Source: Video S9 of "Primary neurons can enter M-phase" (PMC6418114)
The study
The authors force cell cycle re-entry in cultured hippocampal neurons from embryonic CD-1 mice, transfected after 15 days in vitro, by expressing t1EK2 (truncated Cyclin E fused to Cdk2). They combine this with blocking of p53 and of cell cycle checkpoints, and test how far the neurons progress.

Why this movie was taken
It follows one live transfected neuron expressing t1EK2, dominant-negative p53 and topoisomerase-2α. RFP (red) shows cell shape; H2B-EGFP (green) labels chromatin. The main panel shows both; the inset enlarges the H2B-EGFP signal. Cells were held at late G2 with the Cdk1 inhibitor RO3306 from the day of transfection. Two days later caffeine was added to inhibit ATR/ATM, RO3306 was washed out 3.5 h afterwards, and caffeine was added again. Wide-field fluorescence, 20x objective, one frame every 30 min; the printed clock runs from 0 to 1140 min. How clock zero relates to the drug steps is not stated. No scale bar is visible in the first and last frames.

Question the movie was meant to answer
After release from the late G2 block, what happens to the neuron's shape and chromatin over time?

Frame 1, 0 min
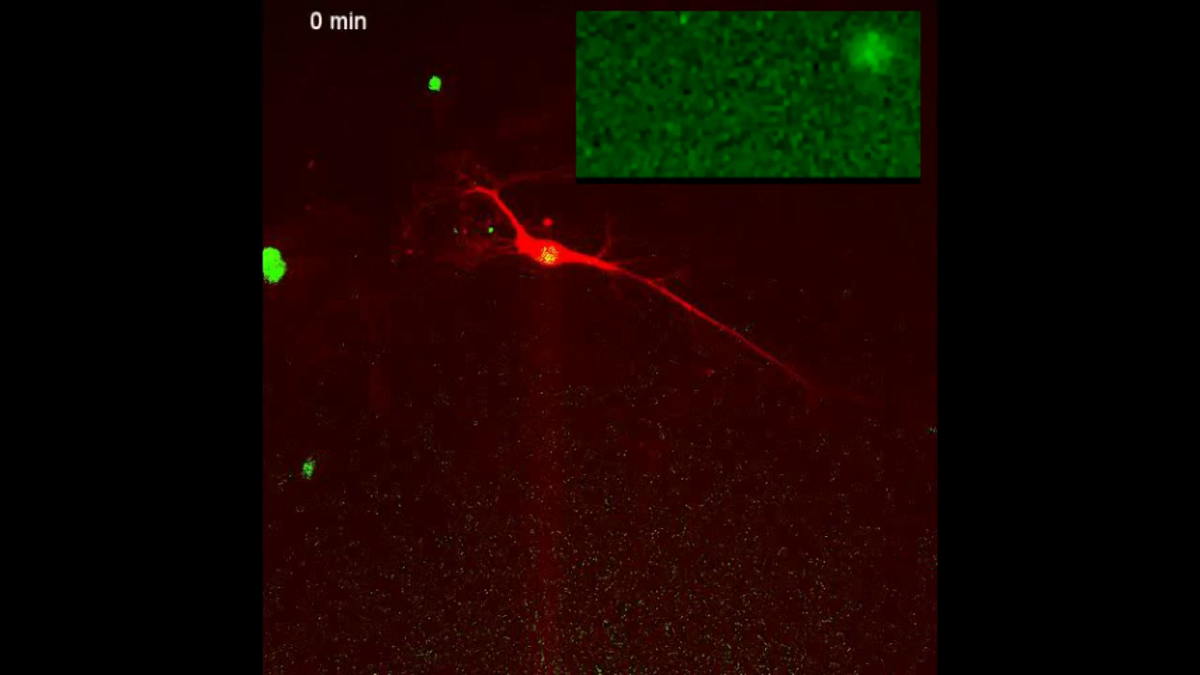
A hippocampal neuron normally leaves the cell cycle for good and commits its microtubules to long, stable processes, which a dividing cell would need to rebuild into a spindle. Here t1EK2 supplies cyclin E-Cdk2 activity that drives it back through G1/S, while dominant-negative p53 weakens the arrest and death responses that this would provoke. Topoisomerase-2α should help untangle replicated DNA. RO3306 blocks Cdk1, the kinase that in cycling cells triggers chromosome condensation, nuclear envelope breakdown and rounding; caffeine inhibits ATR/ATM, which would otherwise restrain Cdk1 when DNA is damaged or incompletely replicated. The test is whether freeing Cdk1 can push such a differentiated cell into mitosis, and how far.

At clock zero the neuron still has interphase, differentiated architecture: RFP fills an elongated, unrounded soma, a thick branching process, one very long tapering process and several fine side branches. H2B-EGFP marks a single nucleus within the soma, and in the inset its chromatin is one weak, diffuse patch with no condensed figure or plate, though resolution is too coarse to exclude early condensation. This fits a G2 hold but does not prove it, since DNA content is not measured and the drug state at this moment is unknown. Other H2B-EGFP-bright bodies nearby, lacking clear RFP-filled processes, are probably other cells or remnants.

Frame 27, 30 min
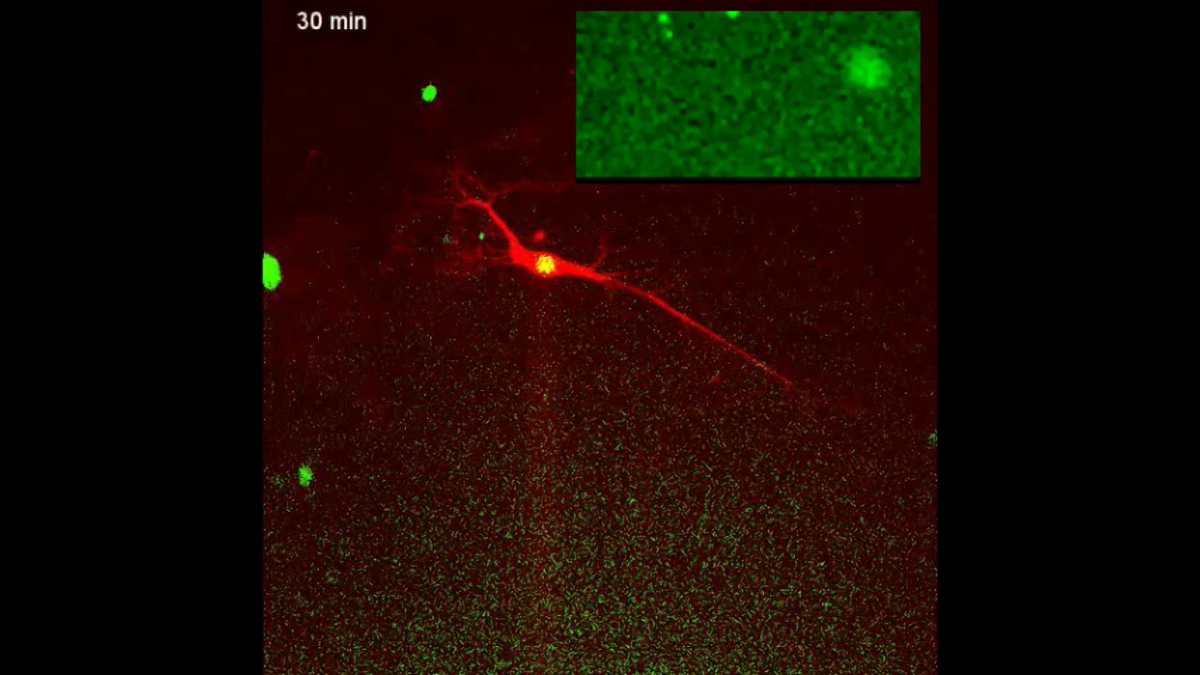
The neuron is still in its interphase, differentiated state, with no visible step into mitosis over this half hour. RFP still fills an elongated soma, the thick branching process and the long tapering one, so the cell has neither rounded up nor withdrawn its arbor. Its shift in position is shared by neighbouring bodies, so it is not migration.

H2B-EGFP is stronger over the single nucleus, but the chromatin patch stays broad and about as wide as before, without a plate or separate masses. Condensation should pack the same histone into a smaller, sharper body; because background signal rises too, exposure or focus could explain the gain.

In cycling cells, RO3306 washout often brings mitosis within about an hour. If this neuron has already been released, Cdk1 activity is probably still below the threshold for entry, but the unknown drug timing means it could equally still be blocked.

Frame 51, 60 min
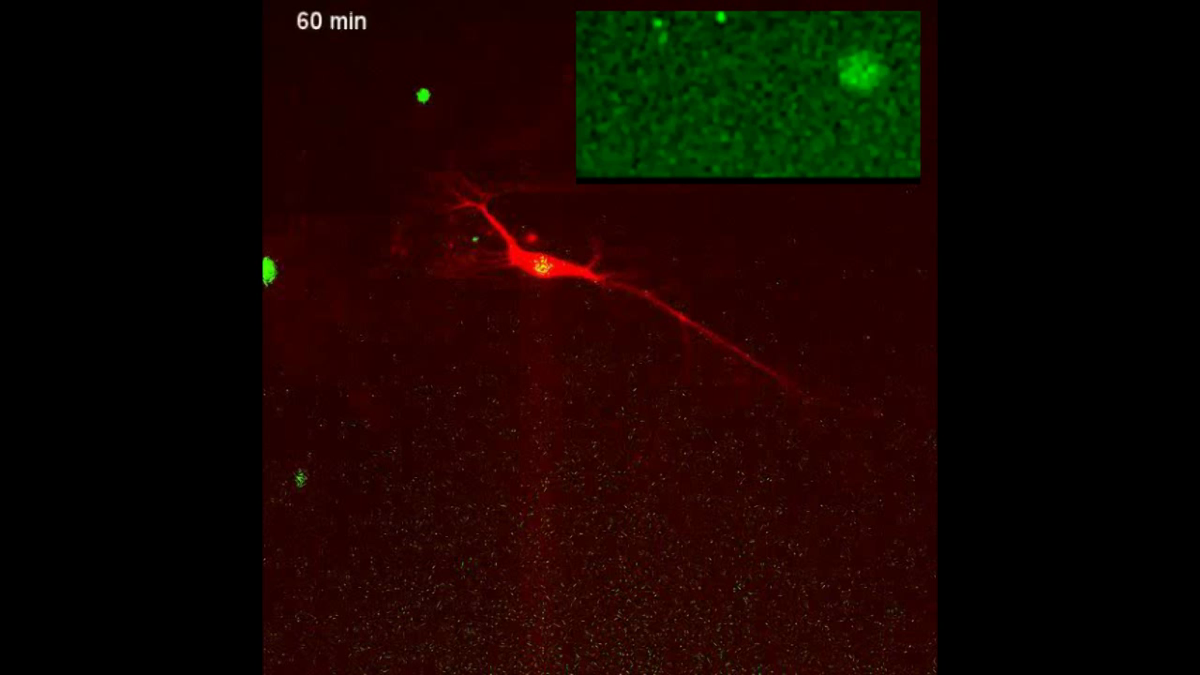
The neuron remains in its interphase, differentiated state, an hour into the clock. Its chromatin is still one broad, oval H2B-EGFP patch of about the same width as at 30 min, not the smaller, sharper body that Cdk1-driven condensation should produce. The patch looks a little more mottled, which could be early prophase, but mouse nuclei normally carry heterochromatin clumps (chromocentres), and the grain is close to the noise.

The background and a neighbouring body fall back, so the general brightening at 30 min was probably imaging. The nucleus itself stays about a fifth brighter above background than at clock zero without becoming smaller, which fits accumulating reporter or better focus more than chromatin packing.

The soma stays elongated and both main processes persist, so the microtubules supporting them have probably not been broadly dismantled. The long process is dimmer beyond the soma, but it still reaches about as far, so this is not retraction. If Cdk1 has been released, it has not yet produced a recognisable mitotic response.

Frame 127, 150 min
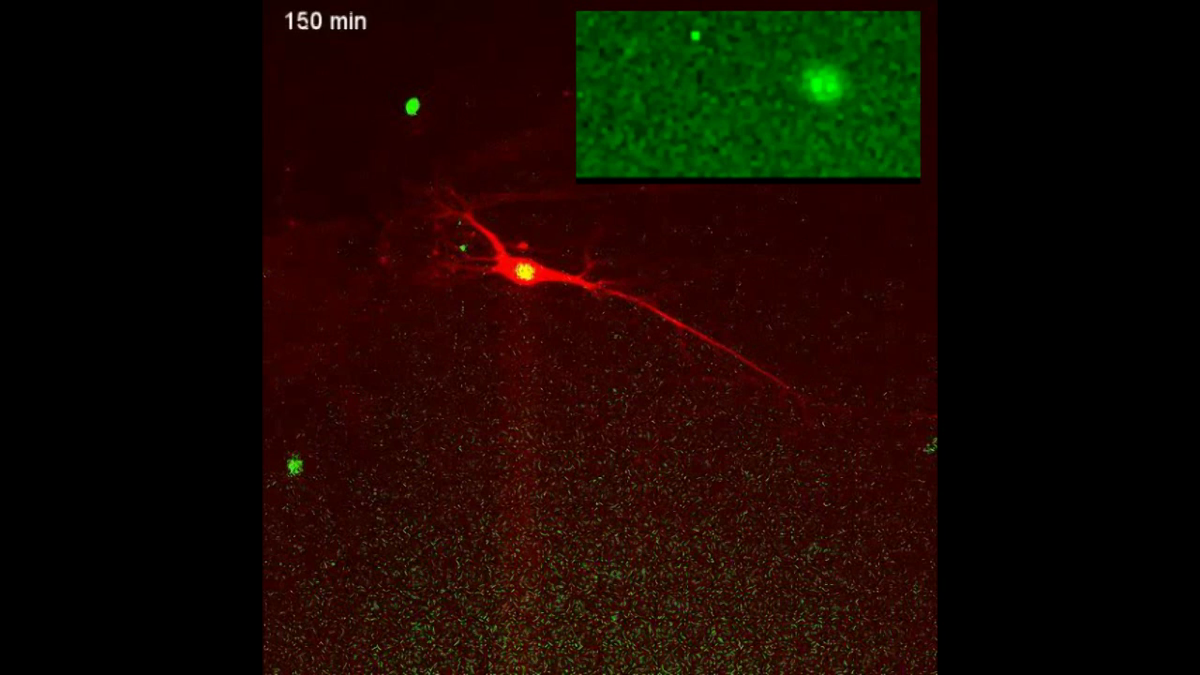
The neuron is still interphase-like, although its soma begins to fill out around the nucleus and its chromatin briefly looks more concentrated. The cell body, a long spindle at 60 min, bulges slightly around the nucleus by 120 min, and its taper toward the long process is a little narrower by 150 min. H2B-EGFP strengthens over the same period, and at 150 min its broad mottled patch shows a brighter, tighter core within a dimmer rim.

Early Cdk1-driven condensation would concentrate chromatin in this way, and cortical tension with loosened adhesion would start rounding. But the outer edge of the chromatin has not shrunk, and a neighbouring body and the background also brighten at 150 min, so focus, exposure or continued H2B-EGFP expression could explain the gain. One time point cannot show a trend. The two brightest spots in the core could be chromocentres, and are not evidence of chromosome separation.

Both main processes persist, and the long one reaches about as far, so any rounding is confined to the soma and the arbor remains supported.

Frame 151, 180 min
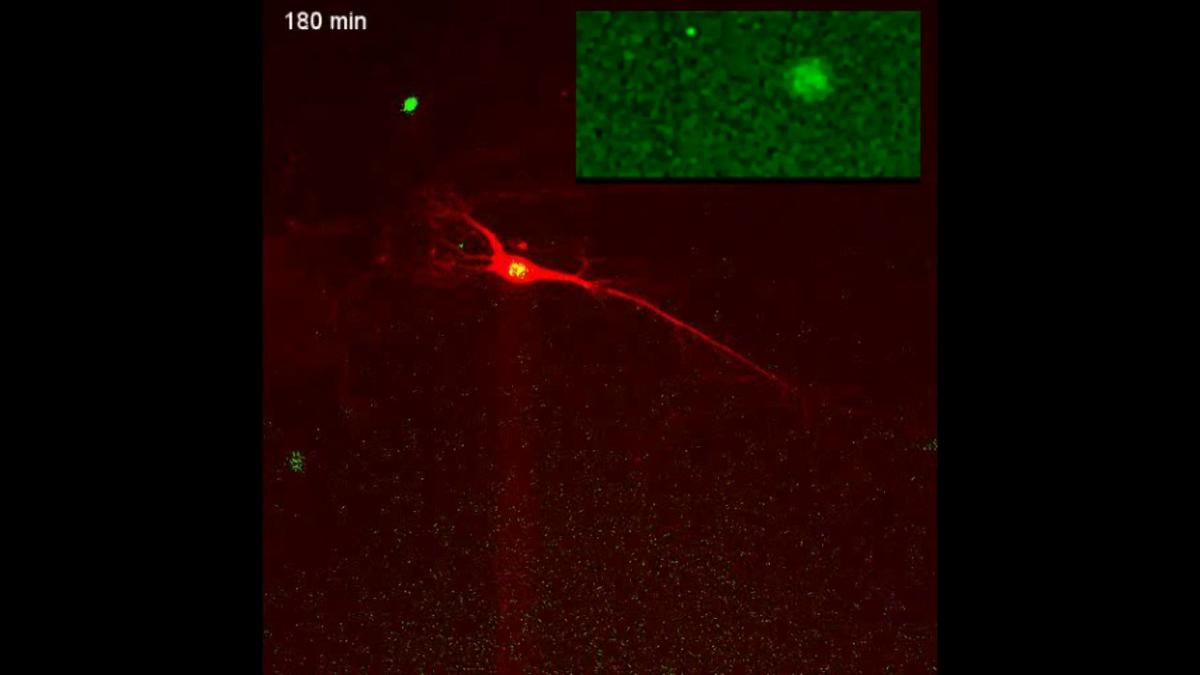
The neuron has not moved further toward mitosis, and the case for early condensation is weaker. The H2B-EGFP patch dims as a whole between 150 and 180 min, stays about as broad as the nucleus was before, and loses its standout pair of bright spots while keeping the usual mottling. Once Cdk1 commits a cycling cell to condensation, its chromatin normally keeps compacting until envelope breakdown, so a patch that simply dims within 30 min does not fit steady prophase. The background and a neighbouring body dim too, so the concentration seen at 150 min was probably largely focus or exposure. A brief, reversed prophase is possible but cannot be shown here.

The soma keeps its bulge around the nucleus and its taper into the long process, without rounding further. Both main processes persist with little change in reach, so the microtubules supporting them are probably still largely intact. If Cdk1 is free, its activity is probably still too low for committed entry.

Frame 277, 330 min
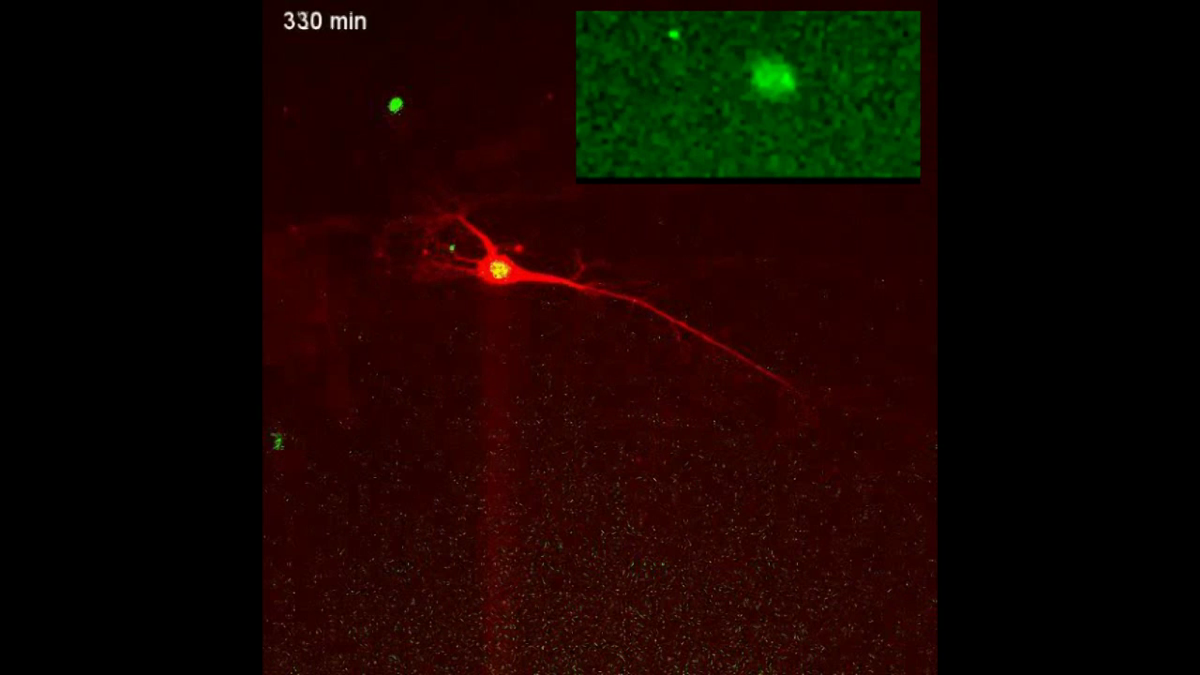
The neuron's nucleus shifts within its cell while the chromatin stays in an interphase-like state. Across these 150 min the nucleus and soma draw steadily away from the side branch on the long process and toward the branching process, so the distance from nucleus to side branch is about half as long again as at clock zero. The soma widens slightly around the nucleus, but the base of the long process keeps its width, so the cell looks rounder mainly because a longer stretch of process now separates the soma from the side branch.

Soma translocation, with the nucleus moving toward the branching process, fits this best. Cortical tension with loosened adhesion could add the slight widening, with the processes still anchoring the cell. Partial Cdk1 activity is one possible trigger, but stress would fit as well.

H2B-EGFP still marks a single broad patch whose brightness and width fluctuate without steady compaction, so the change is not accompanied by recognisable condensation. The long process keeps its reach; the branching one persists but looks thinner, with fainter fine branches, perhaps early withdrawal.

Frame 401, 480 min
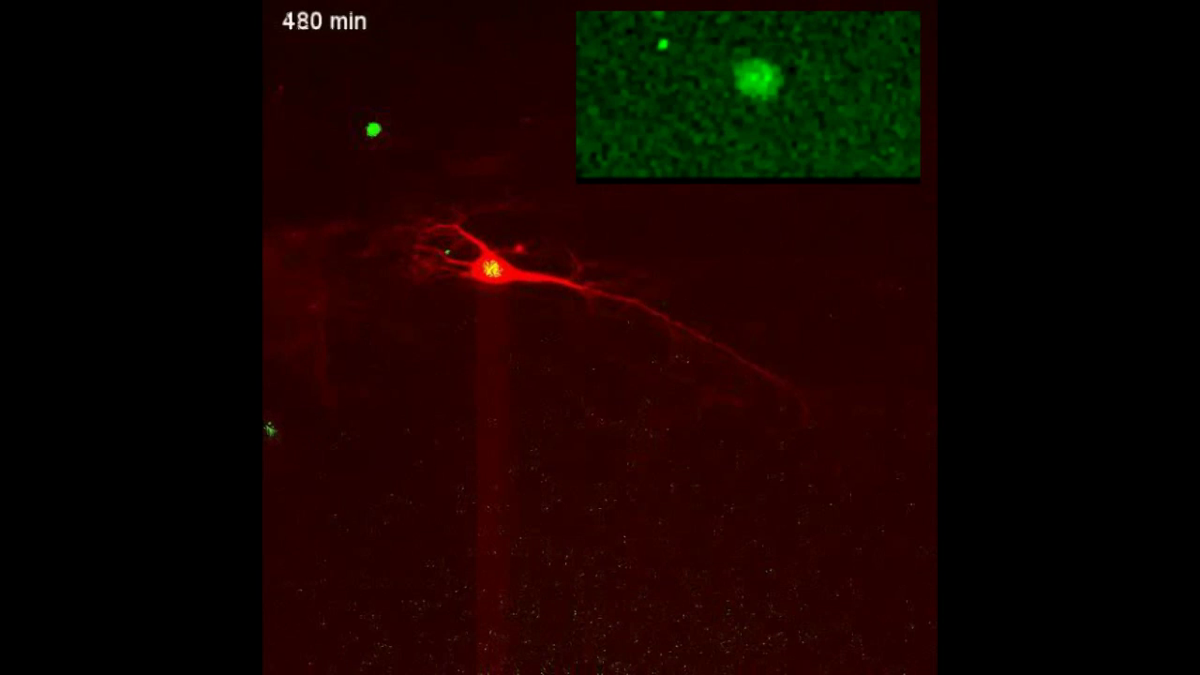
The neuron holds an interphase-like state, and its soma has hardly changed shape since 330 min. The cell body is a teardrop that runs into the base of the long process, about as wide at the nucleus and at that base as before, so it is not being pulled into the sphere that mitotic cortical tension would produce. The nucleus moves only slightly further from the side branch, continuing the earlier slow shift.

H2B-EGFP stands out better as background falls, but its single mottled patch is as broad as before or slightly broader. This fits better focus or accumulating reporter, not condensation. If RO3306 was already gone at clock zero, eight hours without entry would suggest that Cdk1 activation itself is limited, perhaps by low cyclin B or persistent inhibitory phosphorylation; neither is measured.

The fine branches beside the soma are clear again, so the early withdrawal I suspected at 330 min was probably a focus effect. The long process looks fainter distally but keeps its reach, so its cytoskeletal support probably remains.

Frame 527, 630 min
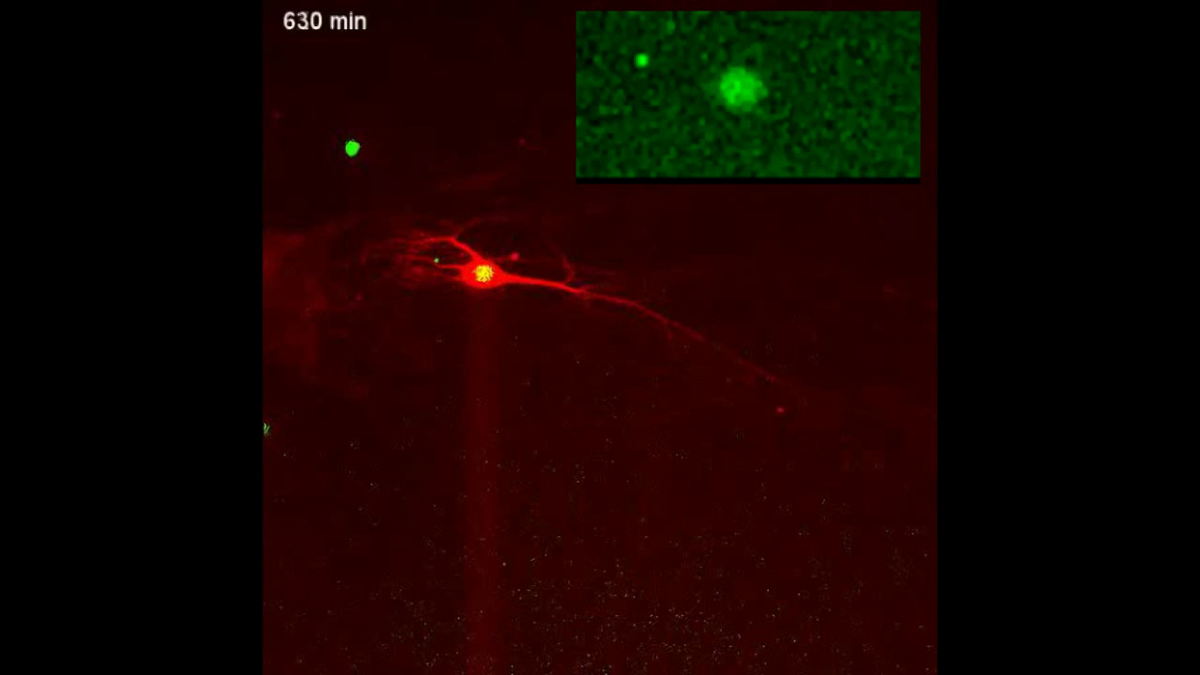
The neuron still does not enter mitosis, but the far half of its long process is fading. Its distal stretch loses most of its RFP signal between 480 and 630 min and its hooked end becomes hard to trace, while the middle of the process and the branches nearer the soma stay as bright as before. A small RFP-bright body appears beside this end by 510 min, grows brighter and sharper as the process beside it dims, and shifts slowly away from the soma. Because that body stays in focus, tilt alone is an unlikely explanation for the fading; thinning or withdrawal of the distal process fits better, and the body could be a swelling or fragment it left, though its origin is unclear. Moving outward, it is probably not a tip being reeled in.

The soma keeps its teardrop form, and only the base of the long process becomes slightly thinner. This is far from the quick, marked rounding of most cycling cells at mitotic entry.

H2B-EGFP marks one patch, brighter and more even but about as wide as before. This fits accumulating reporter or better focus more than condensation.

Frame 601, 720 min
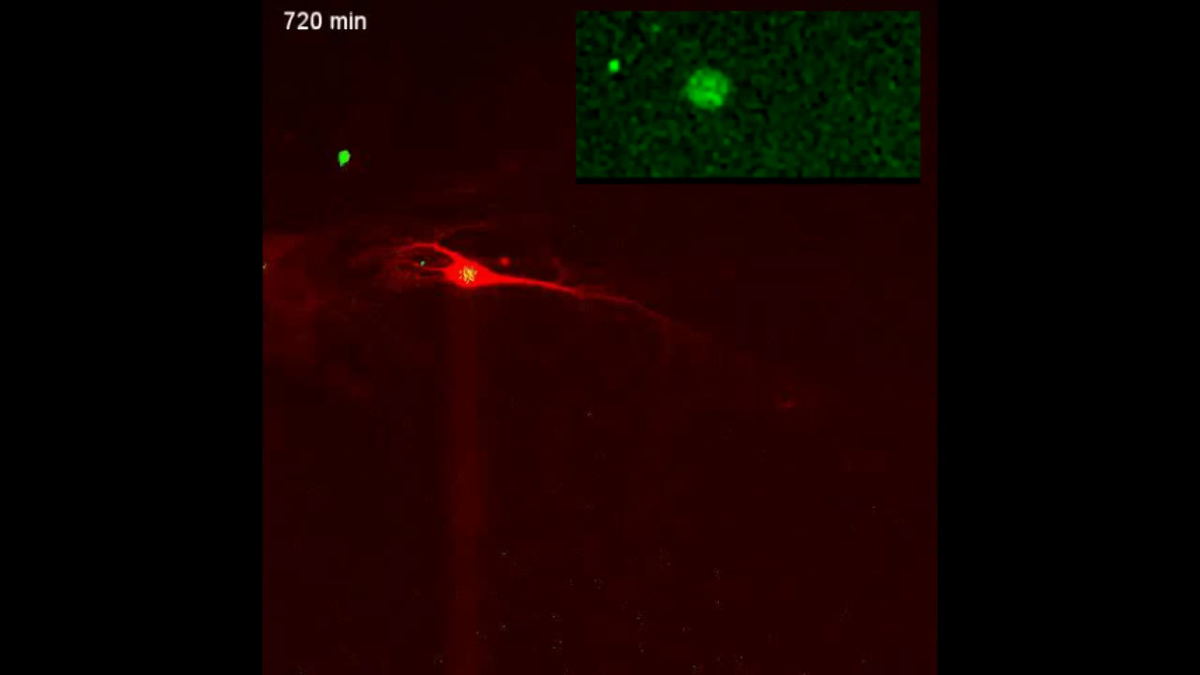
The neuron remains in an interphase-like state, and its soma changes little between 630 and 720 min. The cell body is still a teardrop flowing into the base of the long process, with none of the sustained contraction that rounds a cell for mitosis. The nucleus moves slightly further from the side branch and toward the branching process, continuing its slow displacement.

H2B-EGFP now marks a nearly circular, sharper-edged nucleus with dark gaps between brighter clumps, but its width hardly changes. This fits chromatin still confined within an intact nuclear envelope. The clumping could be early prophase, but it is no stronger than at several earlier times, so chromocentres and better focus on the nucleus explain it as well.

The distal part of the long process is almost gone from view. At 720 min its side branch and the small RFP-bright body near its end also blur or dim, so focus has shifted in that frame. At 660 and 690 min, however, the body was still sharp while the process leading toward it was already very faint. Distal thinning or withdrawal is therefore likely, while the proximal half and its branches persist.

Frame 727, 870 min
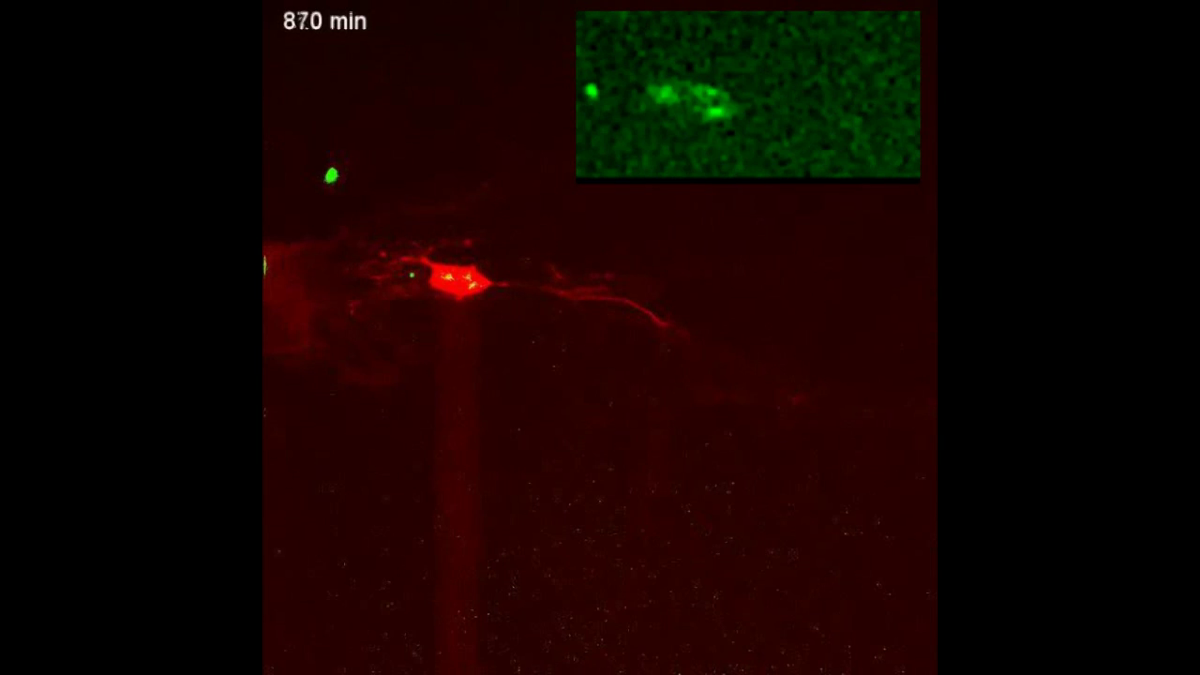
The neuron has entered mitosis, but its chromatin then spreads out in a disorderly way. By 750 min the round nucleus has collapsed into a smaller, brighter, ragged H2B-EGFP mass, with its bright area down by about 40% while total H2B-EGFP hardly changes. Packing of the same chromatin is expected when Cdk1 drives condensation and the nuclear envelope breaks down, though no envelope marker confirms this. Whether the clumped nucleus at 720 min was already prophase stays open.

Rounding is quick: by 780 min the soma has gathered into a compact oval and the base of the long process has thinned almost to nothing. Cortical contraction and microtubule dismantling are probable causes. The process persists farther out, while branches near the soma look beaded.

From 810 min the chromatin lengthens along the soma, and by 870 min it forms two uneven groups, the one nearer the long process holding about two thirds of the signal. No clear metaphase plate comes first, though a brief one could fall between frames. Disordered anaphase, or chromosomes scattered by a faulty spindle, could explain this; damaged or under-replicated DNA is possible under caffeine. Apoptotic fragmentation seems less likely without compact, round chromatin bodies. The soma becomes angular, but no cleavage furrow is visible.

